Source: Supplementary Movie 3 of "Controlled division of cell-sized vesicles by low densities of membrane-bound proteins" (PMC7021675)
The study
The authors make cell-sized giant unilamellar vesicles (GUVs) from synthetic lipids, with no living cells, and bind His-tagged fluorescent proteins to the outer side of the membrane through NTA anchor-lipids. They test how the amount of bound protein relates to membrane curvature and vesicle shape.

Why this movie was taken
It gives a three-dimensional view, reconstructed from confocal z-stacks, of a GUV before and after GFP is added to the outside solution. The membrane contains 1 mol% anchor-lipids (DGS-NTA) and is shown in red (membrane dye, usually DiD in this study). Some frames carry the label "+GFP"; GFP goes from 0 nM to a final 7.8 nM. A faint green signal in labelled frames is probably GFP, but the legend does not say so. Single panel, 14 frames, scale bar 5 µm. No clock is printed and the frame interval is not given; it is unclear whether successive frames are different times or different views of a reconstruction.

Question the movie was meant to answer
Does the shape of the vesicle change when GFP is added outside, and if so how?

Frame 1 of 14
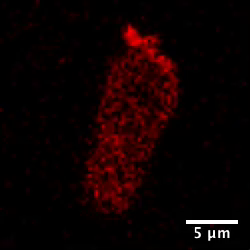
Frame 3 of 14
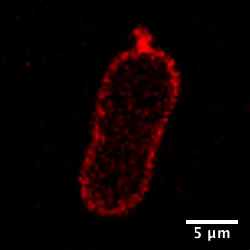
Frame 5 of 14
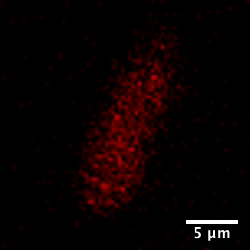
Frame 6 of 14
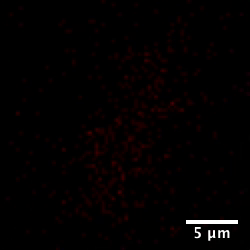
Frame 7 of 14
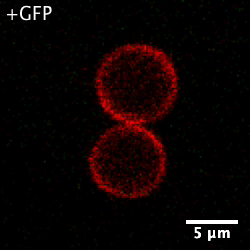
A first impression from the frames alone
Membrane area is conserved but enclosed volume is not: the tube as seen holds too much water to become two near-equal spheres. Seen: the parent's mid-section is about 16-17 µm long (without stalk) and 6.5-7.5 µm wide, and the daughters are about 7.8 and 7.1 µm wide. If the tube is as deep as it is wide, its area is about 350-375 µm² and its volume 520-565 µm³. The two spheres have about 350 µm² and 435 µm³. Established geometry: that tube has a reduced volume near 0.84, while two near-equal spheres need about 0.71. At fixed area and volume, 0.84 would give one large and one small sphere with a diameter ratio near 2.3, not 1.1. Inference: either the tube was markedly flatter or thinner than its mid-section suggests, or water left between the stacks (evaporation, osmotic effect of the added solution, transient pore). If water left, deflation and protein-driven curvature acted together, and daughter size ratio would be set by the water loss. Adding the 3 µm vesicle barely changes the volume deficit.

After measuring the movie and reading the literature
Dividing vesicle's apparent water loss is unproven
In one movie of one artificial vesicle, the tube seems to hold 15-18% more water than the two spheres seen later, but its depth was never calibrated, so real water loss, which would be unremarkable, cannot be told from measurement error.

No test available here can say whether water left this vesicle: neither z-step, osmolarity, a volume dye nor tracking between the stacks is available. What follows concerns one vesicle (1 of 1), one slice before and one after.

Seen: traced along the membrane ridge, the tube is 15.9 µm long and 5.6-6.7 µm wide. If it is round, area is 311 µm², volume 408 µm³ and reduced volume 0.79. The daughters have radii 3.60 and 3.20 µm, area 292 µm², volume 333 µm³, reduced volume 0.711. One outer-edge setting gives 365 against 360 µm² and 540 against 457 µm³; other settings failed. Area agrees within 1-6% and apparent volume is 15-18% lower. At fixed reduced volume the daughters' diameters should differ about two-fold; they differ by about 10%. The mismatch is thus present under the round-tube assumption, but milder than first stated (0.79-0.82, not 0.84).

Untested: the cause. Cap fill-in suggests about 0.9 µm per slice for the spheres but 1.5-1.6 µm if the tube is round (inference). A depth/width ratio of about 0.8 would give 327 µm³ and 276 µm², close to the daughters; 0.55 would leave area about 19% short. Tilt to 30° does not close the gap.

Comparison material is limited. Of two published pairs measured by eye, one has the same sign (Fig. 2d C to C', 0.80 to 0.717; the paper lists 0.73 for both) and one the opposite (Fig. 3b I to II, 0.63 to 0.707). C to C' also loses 24% of its area, and Fig. 3b I is out of plane at its waist, so neither is a clean control. Movie 1, at stated constant osmotic conditions, shows apparent volume rising 10-20% as the bud retracts, but area rises too, across a zoom change, and reduced volume shifts only about 0.03. That is less than the gap here and counts against my reading. Movie 2 cannot test it.

I therefore lean only modestly to slice-geometry error (about 50%) over real deflation (about 35%). Deflation would need an 11-15% osmolarity rise at fixed area (inference), near one of the paper's 10% steps. It would be unremarkable: the paper already says volume-to-area ratio sets daughter size, and PMC8252472 shows osmolarity, including evaporation, driving vesicle division. What is left as new is an unreported volume mismatch in one vesicle. Calibrated stacks, an internal dye and a GFP-free control would settle it.

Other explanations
1. Real osmotic deflation between stacks, about 35%. For: area roughly kept, volume down 15-18%; at fixed area, v 0.79-0.82 to 0.711 needs about an 11-15% osmolarity rise (inference), near one of the paper's 10% osmotic steps; C to C' has the same sign. Against: nothing records osmolarity or time; GFP was diluted in the GUV buffer, and nanomolar GFP adds no meaningful osmolarity (established); Fig. 3b has the opposite sign. Untested.
2. Different vesicle in the second stack, or wrong scale in one stack, about 10%. The vesicle is not followed between stacks and parent images look coarser. Scale error alone cannot remove the v gap because v is scale-free.
3. Exchange with the bright stalk or the third vesicle as main cause, about 4%: the third vesicle adds only about 10 µm³. Its origin is not seen.
4. Transient pore, about 1%: untested.

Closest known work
Nearest, opened (passages): PMC8252472, Division and Regrowth of Phase-Separated GUVs. Same: volume-area geometry; osmolarity ratio sqrt2 for symmetric division, less for asymmetric; water evaporation can trigger it. Differs: phase separation, spherical start, no protein-driven curvature. Source PMC7021675 (opened): same role of v and osmotic deflation; differs in listing v as unchanged on GFP addition. PMC8155335: seen in search only. Left as new: only the unreported volume mismatch in this one vesicle, cause unresolved.

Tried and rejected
Tilt: v falls only to 0.757 at 30°. Flattening to 0.55: area 236 µm², too small. Third vesicle: hardly changes volume. Multi-threshold robustness runs failed or merged the daughters and are discarded apart from one setting whose sphere control gave v 0.996. Movie 1 threshold masks failed, replaced by radial ridges. Movie 1 as strong proof of 10-20% volume error: withdrawn, because area rises with it across a zoom change and v shifts only about 0.03. Fig. 2d B to B' not measured (B has no clear outline). Integrated dye as an area measure: not used, since display differs between stacks.

